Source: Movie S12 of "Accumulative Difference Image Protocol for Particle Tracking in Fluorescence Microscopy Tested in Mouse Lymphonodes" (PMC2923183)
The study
The authors develop a particle tracking program for low signal/noise fluorescence images and test it on lipid nanoparticles in cultured cells and on lymphocytes in mouse lymph nodes.

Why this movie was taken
It is one of the lymphocyte test cases. Labelled NK or T cells (which type is not stated for this movie) were injected into BALB/c mice with GFP-expressing dendritic cells about 24 h earlier. The node was removed, kept at 37°C in oxygenated solution and imaged by two-photon microscopy 50–200 µm deep. Lymphocyte stacks were projected (summed) to 2D. Single panel, inverted gray: fluorescent signal is dark. The green line is not fluorescence; it is the computed track of one target, overlaid on the images, with dark to light green coding earlier to later times. Very dark parts of the track can look like cells. 264 frames; the matching figure gives a field of 230×230 µm. Volumes took 16–35 s in general; the exact interval here is not stated. No printed clock or scale bar.

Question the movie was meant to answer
How does the tracked lymphocyte move relative to its neighbours, and can its identity be followed over time?

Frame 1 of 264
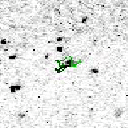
Transferred lymphocytes, either NK or T cells, sit here inside an explanted lymph node about a day after injection, long enough to have left the blood and entered the tissue. The node is packed with unlabelled lymphocytes, stromal fibres and dendritic cells, so the few labelled cells are a sparse sample of a crowd. In other lymph node imaging, T cells crawl along the stromal network by actin-driven movement, turning often and pausing on dendritic cells to scan for antigen, whereas NK cells have been reported as slower or faster depending on conditions. The movie asks whether one such cell can be followed without being confused with a neighbour.

At the start, roughly ten labelled cells are scattered through the field, most about 10 µm across, as expected for lymphocytes; one wider profile is probably two touching or overlapping in projection. A single frame cannot show who is moving. The target's computed path is already drawn in full, folded into about 50 by 30 µm, which predicts a repeatedly turning, confined walk with some net displacement. A compact cell-like signal lies within the path, but the path's dark early segments make its identity as the target uncertain.

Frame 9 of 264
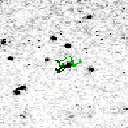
Several lymphocytes are now crawling independently, while others barely move. The two cells just above the target part in different directions, one going about 11 µm left and the other about 15 µm right and slightly up. The cell right of the target comes about 7 µm closer, and one at the far left edge stays put. Such divergence cannot come from tissue drift; each cell is probably steering by its own actin-rich front through the crowded node. At the usual 16–35 s per volume, the fastest cell covers roughly 3–7 µm/min in projection, below the mean of about 10 µm/min measured for T cells in explanted nodes (PMC5009809) but not enough to tell T from NK cells.

The wide profile at lower left stretches into two lobes, supporting two closely apposed cells rather than one, though they still touch in projection. Inside the fixed path, the dark patch shifts only about 4 µm, so real fluorescence, probably the target, lies there. The target appears slow at first, and no neighbour has yet come close enough to confuse its identity.

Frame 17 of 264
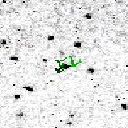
The two touching lymphocytes at lower left now part completely, ending about 25 µm apart, which confirms they were separate cells. Just before they separate, the upper one is drawn into a thin tail that still reaches its partner, then pulls the tail in; this fits adhesion at a contact better than mere overlap in depth, though projection cannot prove it. It does most of the travelling, about 14 µm to the right, with a broad body leading. That polarised shape fits an actin-driven front pulling a contractile rear (uropod), though neither molecule is labelled. Its partner moves only about 8 µm, downward.

The cell above the target keeps heading right, another 18 µm or so, while its former neighbour creeps left; such persistence over successive intervals is directed crawling rather than jitter. The cell right of the target has stalled, and the far-left cell still holds its place, perhaps held by contacts we cannot see.

The target has begun to crawl: it stretches to nearly 20 µm, then its signal shifts about 8 µm left and slightly down along the dark, early part of its path. A faint smudge appears just above that path, possibly a cell entering the imaged depth and a future source of confusion.

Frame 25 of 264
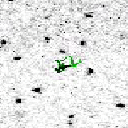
The target lymphocyte keeps crawling slowly left and down, about 8 µm along the early part of its path. Its own body slips beneath the dark drawn line and is hard to see there, but the same recording with a different overlay shows a compact cell of unchanged strength, so it has not left the imaged depth.

A new lymphocyte has probably climbed or sunk into the imaged depth above it. The faint smudge seen there earlier darkens into a compact signal within a few frames and persists in nearly the same place, too steadily for noise, though it stays weaker than most neighbours. Because both signals are present together, the newcomer is a different cell; it sits only about 29 µm away, making identity harder to hold.

The tailed lower-left lymphocyte keeps crawling right, about 16 µm with its tail still behind, while its former partner drifts 8 µm downward. The pair above the target continues to separate, and the cell at the target's right remains stalled, so individual motility states are lasting longer than one interval.

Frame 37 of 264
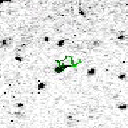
The target lymphocyte is still creeping left, then slows. It lingers for several frames on the early loop of its path and ends about 6 µm farther left and down, staying compact and equally dark. Since it set off about 28 frames ago it has covered roughly 22 µm, a pace near 1.5–3 µm/min at the usual intervals, so it is a slow walker rather than an anchored cell. Whether it is held by contacts or is scanning as it goes cannot be seen.

The newcomer above it is clearly a separate cell: it dims at first, then darkens as more of it probably enters the imaged depth while it crawls about 16 µm away, leaving nearly 50 µm between them and easing the identity problem. The once-tailed lower-left cell now comes nearer instead, about 10 µm right and up, then slows and rounds, as a crawling cell losing polarity might.

Elsewhere, the fast cell heading right fades as it travels, probably leaving the imaged depth, while a faint cell at the far right strengthens almost in place and another enters across the right edge. The cell at the target's right remains stalled, showing that pauses and runs coexist in this shared tissue.

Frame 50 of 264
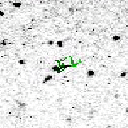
The rounded lower-left lymphocyte has polarised again and is crawling toward the target. It first stretches into a slender body with a thin rear tail, then speeds up, covering about 18 µm up and right. Its rounding was therefore a pause between runs; probably its actin front re-formed while its contractile rear was drawn out behind.

The target's probable signal edges only about 5 µm left, uncovering part of its early loop, so it is still searching locally or loosely held. The gap between the two narrows from about 42 to 23 µm, making this neighbour the main new identity risk. Nothing shows that either cell attracts the other.

Above the target, the newcomer nearly stalls while its left neighbour turns and comes within about 16 µm, ending its earlier leftward drift. Two cells enter at upper left, one leaves at lower right, and the former partner fades at lower left, probably moving out of depth.

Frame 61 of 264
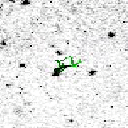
The crawling lower-left lymphocyte has now reached the target, touching it or overlapping it in depth. It advances about 15 µm, its tail shortening and then trailing again, while the target's probable signal shifts only a few micrometres. By the end the two form one dark mass along the target's early path. This is the hardest identity test so far: a tracker could swap cells here, and only their separation, as with the earlier touching pair, may show which is which.

The newcomer above ends its pause and turns back toward the target, stretching along its direction of travel and covering about 17 µm, which fits renewed polarity. It remains about 30 µm away. Two cells approaching from opposite sides could suggest a shared lure, such as an unseen dendritic cell, but chance is as likely, since the upper-right cell drifts about 11 µm left and up and the upper-left one heads up and right.

The newcomer's left neighbour fades, probably leaving the imaged depth, and the far-right cell exits. The cell at the target's right remains stalled.

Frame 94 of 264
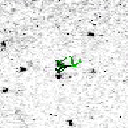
The target's meeting has become a three-cell encounter that then partly breaks up. The newcomer crawls about 30 µm down into the contact site, and the joined signals compact into one broad mass, roughly twice the area of a single cell. Two signals then part, one slipping below the path while the other moves up along it, ending about 22 µm apart. The computed path follows the upper branch, so that is probably the assigned target, but the images alone cannot exclude a swap. Indeed the same program's path for the lower-left cell, shown in companion Movie S13, takes this upper branch too, so it did not separate the two. Each parted signal is about one cell in size, so one lymphocyte is unaccounted for: it may be overlapped or out of depth. Brief gathering and dispersal suit cells sharing a route or scanning an unseen dendritic cell, and argue against a lasting cluster of all three.

Meanwhile the upper-right lymphocyte runs about 38 µm left in a nearly straight line, roughly 2–4 µm/min at the usual intervals, so its polarity outlasts many frames. The stalled cell at the target's right fades in place, probably shifting in depth, while the bottom cell strengthens almost in place, probably coming further into it.

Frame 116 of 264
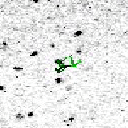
The target lymphocyte, if it is the upper signal, keeps crawling after the encounter, then stops and begins to turn back. The signal spreads to about 17 µm as it moves some 10 µm up and left along the path, compacts to about 10–13 µm and stalls there, then stretches again and edges about 5 µm back. A cell extending, rounding and re-forming a front elsewhere could do this, but the first spread could also be the missing third cell within the overlap; once compact, the signal is no larger than one lymphocyte. Its parted neighbour slips about 7 µm farther down, widening the gap to some 33 µm. The immediate risk of a swap therefore falls, though this cannot show who was who at the contact.

Two lymphocytes strengthen as they probably come into depth, then run up and right: one left of the target covers about 16 µm and ends slender with a trailing tail, while one at lower left covers about 18 µm, then slows. The cell between them on the left stays put before stretching and shifting about 9 µm left. The upper-right cell keeps its leftward run, another 22 µm at nearly its earlier pace.

The stalled cell at the target's right briefly darkens again, then fades out, so it had probably hovered at the limit of the imaged depth.

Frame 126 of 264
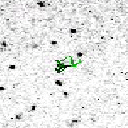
The target has probably ended its pause and is doubling back. Its dark signal leaves the upper-left loop and slides about 7 µm down the path toward the earlier contact site, uncovering the loop. Reversal after so little travel suits local searching, with a new actin front probably forming on another side, though dark track segments blur its exact position. Its parted neighbour creeps only about 4 µm farther down, becoming lobed. They remain roughly 30 µm apart, so a swap is unlikely here.

Two lymphocytes darken, probably coming into depth: one beyond the neighbour shifts about 11 µm down and left, and another settles near the later end of the path, a possible future identity risk. The slender cell left of the target moves about 14 µm up and fades.

The upper-right cell keeps its leftward pace, about 10 µm, while rounding, so a compact profile alone does not prove a pause. A lower-left cell waits, then stretches and advances about 12 µm up and right, again alternating pause and run.

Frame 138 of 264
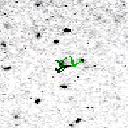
The target lymphocyte has probably settled back into local searching after its reversal. Its signal stays compact among the left-hand loops, edging only about 5 µm up and right, and darkens again after a brief dimming, so it has not left the imaged depth. The parted neighbour shifts about 11 µm down and right, away from it, and becomes a thin profile.

The main identity risk is now the lymphocyte near the later end of the path. It first lingers, then slides about 11 µm down onto the drawn line itself. Because the target's signal remains some 37 µm away, this cell is probably a different one, lying where the tracker will later place the target.

Above, the leftward cell stretches again and covers another 11 µm, confirming that its rounding was not a stop. The lower-left cell runs about 15 µm up and right, then stalls. A faint cell at upper left travels some 20 µm upward and darkens, probably rising or sinking into depth as it crawls.

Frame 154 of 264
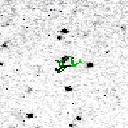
The target lymphocyte has probably ended another local pause and is crawling again. Its signal first darkens and lingers in the left-hand loops, then late in the interval shifts about 8–10 µm up and right onto the arch of the path, in keeping with a new actin front forming after a stall.

The lymphocyte lying on the later path slides off it, about 16 µm right and down. It was therefore probably a different cell using the same tissue space, and the swap risk eases as the gap grows to some 45 µm. A faint signal appears beneath it midway and merges with it, either a second cell rising into depth or its own body spreading.

The lower-left cell reverses its earlier run, covering about 30 µm down and left without an obvious stop, so its direction lasts only one run. Above, the leftward cell slows to about 5 µm while the one below climbs toward it, narrowing their gap to roughly 16 µm. The upper-left cell fades, probably out of depth.

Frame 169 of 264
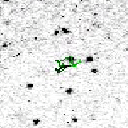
The target lymphocyte is now on a sustained run, probably with its new actin front still active. Its body, drawn out to about 20 µm early in the interval, slides about 11 µm along the arch of the path, then shortens as it starts down the far shoulder, as a polarised cell slowing into a turn would. The drawn track keeps pace, but the program's path for the lower-left cell, shown in companion Movie S13, runs over this same arch, so the agreement does not settle which lymphocyte of the earlier encounter this is.

The lymphocyte on the right splits into two lobes, then into two cells about 23 µm apart, one going up and the other down and right. The faint signal that merged with it earlier was therefore probably a second cell. With the target approaching, the gap to the upper one narrows to about 34 µm, so the swap risk rises again.

Lower left shows how easily a swap could happen: the reversing cell continues about 18 µm down and left and fades, while another enters across the bottom edge and climbs about 10 µm close to where it had been. Above, the climbing cell passes its slow neighbour about 15 µm away, then stalls beside it without visible contact.

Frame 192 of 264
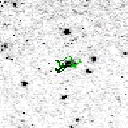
The target lymphocyte ends its run about 9 µm down the shoulder of the path, and a second signal joins it there. The target's signal dims as it slows; then, from about midway through the interval, a faint patch appears some 10 µm above it, where the drawn line had been empty, and the two become one stretched profile. By the end the profile darkens and widens sideways to about 20 µm. A second lymphocyte rising or sinking into the imaged depth beside the target is the simplest reading; a partner hidden beneath it since the earlier encounter, or one cell reshaping, remains possible. Identity is therefore uncertain from here.

The right-hand pair keeps diverging: the upper cell drifts about 7 µm away from the target, while the lower one pauses, stretches and crawls about 11 µm toward it. At roughly 30–35 µm, the lower cell is now the nearer swap risk.

Above, the two neighbours close in until they form one elongated profile, then one compact one. They may be touching, overlapping in depth, or one may have faded out, as in the earlier encounter near the target. Elsewhere, the bottom-left entrant climbs about 12 µm and fades, while the cell below the target crawls about 14 µm away.

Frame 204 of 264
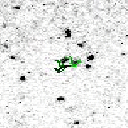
The broad signal at the target now resolves into two lymphocytes. The darker one moves about 9 µm up and left onto the arch, while a fainter one stays on the right, nearly stationary, leaving them almost 20 µm apart. The fainter one lies among the lighter, later track segments, so it is probably the assigned target. The program's path for the lower-left cell, in companion Movie S13, follows the darker one instead, so the program treats both as cells from the earlier encounter. That pairing is an assignment rather than an observation: the two shared one profile beforehand, and a swap cannot be excluded.

The right-hand pair stops diverging: the lower cell climbs about 9 µm and the upper eases left, closing their gap to about 16 µm and crowding the target further.

Above, a lymphocyte darkens about 20 µm below the merged profile, too far and too suddenly for a simple parting, so it probably entered from another depth. It crawls some 14 µm right and slightly down, while the profile above elongates, perhaps one polarising cell or two still overlapping.

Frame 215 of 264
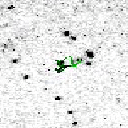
The target lymphocyte has probably resumed crawling after a pause, now separated from the cell that overlapped it. The fainter signal holds still for most of the interval, then late on shifts about 9 µm right and slightly up along the later path. The darker cell retreats about 8 µm into the left-hand loops, so the gap grows to some 35 µm. Moving apart supports two cells and favours the fainter one as target, though its weak signal keeps this tentative.

Its next risk lies ahead: the right-hand pair is now only about 17–21 µm away. The cell arriving from above dims, moves down and right and reaches the upper of the pair, whose profile broadens; they are probably touching or overlapping in depth.

Above, the merged profile parts into two cells about 15 µm apart, so it was two lymphocytes, not one polarising. Again a close encounter ends in dispersal, as expected of passing or brief scanning rather than stable clustering. Near the bottom, a faint cell darkens, probably coming into depth.

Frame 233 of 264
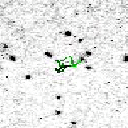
The cell that overlapped the target breaks away, which strengthens the case that they were two lymphocytes. It lingers in the left-hand loops, then leaves the path altogether, crawling about 27 µm up and left and ending stretched along its direction of travel, as a polarised cell would. The fainter cell, the probable target, stays near the path's later end and shifts only about 4 µm, so it has probably paused or become loosely held. More than 60 µm now separates them, though this cannot rule out a swap during their overlap.

The target's remaining risk is the right-hand pair. Early in the interval the lower cell comes within about 12 µm, so that its edge meets the target's in projection, then moves some 8 µm down and away; the two profiles stay distinguishable throughout, so a swap is unlikely. The upper cell stays roughly 15 µm away. Its broad profile elongates, then narrows without a second cell clearly parting, so the earlier arrival may have left the imaged depth.

Above, the separating pair widens to about 25 µm because only the right cell travels. Near the bottom, one cell runs about 21 µm left while its two neighbours barely move, again showing independent motility.

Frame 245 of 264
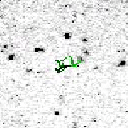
The target lymphocyte probably remains paused or loosely held. Its weak signal fades by roughly a fifth but stays within about 2 µm, near the path's later end, so it is more likely slipping in depth than crawling. The right-hand pair splits up: the lower cell crawls about 13 µm away, while the upper stays roughly 16 µm from the target and fades, leaving it the main swap risk, now with both cells harder to see.

The cell that once overlapped the target continues its run, about 19 µm left and slightly up, first compact and then stretched. It ends over 70 µm away, so its polarity outlasts the escape.

Elsewhere, one left-hand cell climbs about 12 µm while dimming, and the upper of the bottom pair fades in place. Others stay dark, which argues against general bleaching; these cells probably left the imaged depth, individually or with a slight tissue shift. The cell at the right edge moves about 10 µm inward and down. Above, the parted pair widens to about 32 µm, again mostly through the right cell.

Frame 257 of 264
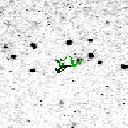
The target lymphocyte probably remains paused or loosely held near the later end of its path: its weak signal flickers, shifts only about 5 µm and darkens slightly at the end. Its nearest swap risk eases as the upper cell of the right-hand pair strengthens and crawls about 10 µm away, widening their gap to some 24 µm. The lower cell also darkens before moving about 12 µm up and right, so the pair draws closer again. Such recovery supports depth changes, rather than bleaching, behind their earlier fading.

The cell that once overlapped the target slows, stretches across its former heading and ends about 12 µm farther up and left, probably turning as its actin front reorients. Above, the formerly slow left cell of the parted pair now starts to crawl, about 12 µm down, while its partner goes about 10 µm right; their gap grows to some 38 µm through the partner's movement alone, since the left cell's descent brings it level with and past the other. The remaining bottom cell holds still, then fades within a few frames, probably leaving the imaged depth.

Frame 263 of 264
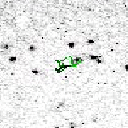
The target lymphocyte ends the movie still paused or loosely held. Its weak signal stays within about 1 µm at the later end of the path, with a separation of about 27 µm from its nearest clear neighbour. That makes a last-moment swap unlikely, but the earlier overlaps leave its full identity chain unproven.

The right-hand pair now comes back together: the upper cell stretches and crawls about 6 µm right and down while the lower moves only about 4 µm, closing their gap from about 20 to 11 µm until their edges nearly meet. A stretched, advancing cell fits renewed polarity, but nothing shows attraction.

The cell that once overlapped the target shifts about 5 µm down and left, rounding and dimming, which supports the turn suggested earlier. Above, the parted pair stops separating as the left cell moves about 5 µm down and right. Several cells share a small downward component, so slight tissue shift may contribute. The right-edge cell is leaving the field.

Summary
Transferred NK or T lymphocytes crawl independently through an explanted lymph node. If volumes took the usual 16–35 s, the movie spans about 70–150 min. Cells alternate pauses, when they are often compact, with runs, when some stretch and trail a tail; actin-driven fronts and contractile rears are the likely but unlabelled machinery. The target mostly searches locally. It crawls about 25 µm left and down by frame 41 (11–24 min), then lingers; a neighbour reaches it by frame 61 and a second joins by frame 77 (20–45 min). Two signals part from about frame 83. The upper one, taken as the target, climbs about 10 µm, stalls, turns back by frames 116–126, and crawls along the arch of its path in frames 154–169 (41–99 min). A second signal joins it from about frame 181, and two cells part from about frame 195; the fainter, taken as the target, stays near the path's later end. Neighbours differ widely: one runs about 90 µm left between frames 50 and 138, another stalls beside the target for over 80 frames. Many cells fade or darken almost in place, probably by changing depth.

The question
The movie answers this partly. Relative motion is clear: neighbours diverge, stall, run and reverse separately (frames 9–17, 50–138, 154), so tissue drift cannot explain it. The target's signal stays within about 50 by 30 µm, ending roughly 16 µm from its start, if it is one cell throughout. Identity is well supported in frames 1–55, when one compact cell moves continuously; its apparent thinning there is only concealment by the drawn line. It is also supported from about frame 200 onward, although a neighbour's edge touches it around frames 217–223. It is unproven across the three-cell merger (61–83) and the second overlap (181–195). Between them a single signal can be followed, but not named: the program's tracks for the target and for the lower-left cell (companion Movie S13) run over the same signal from the merger until the second parting, about 100 frames, and the caption of that movie admits ambiguity. Because the drawn track is the program's own output, agreement with it cannot independently confirm identity.

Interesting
1. Encounters near the target (61–94) and above it (about 180–215) end in dispersal. This could mean passing on shared routes or brief scanning of an unseen dendritic cell; in similar explanted nodes, resting NK cells make short, repeated contacts with dendritic cells, which lengthen after LPS (PMC5009809). Dispersal of signals is fairly certain; actual contact is not, given the projection. A thin tail bridging the lower-left pair as it parted (frames 10–14) suggests real adhesion there. Full 3D stacks with the GFP-expressing dendritic cells shown would separate contact from overlap.

2. Two signals part near frame 195 after one cell-sized signal had been seen for most of the preceding 90 frames. Either two lymphocytes travelled together, one hidden beneath the other, or a third came into depth at about frame 181, as the faint patch above the target suggests. I favour the second, weakly; the program's two tracks imply the first. Unprojected stacks would decide. Several lymphocytes also enter this small territory, including one on the later path at frame 138. A stromal junction or dendritic cell may channel cells there, but chance is plausible; labelled stroma and randomised tracks would test it.

3. Persistent runners and nearly stationary cells coexist. They could be different activation states, or one population switching between modes; the lower-left cell's pauses and runs favour switching for at least that cell. The difference is clear, its cause unknown. Longer 3D tracks with a calcium or activation reporter, and separately labelled NK and T cells, could distinguish these.

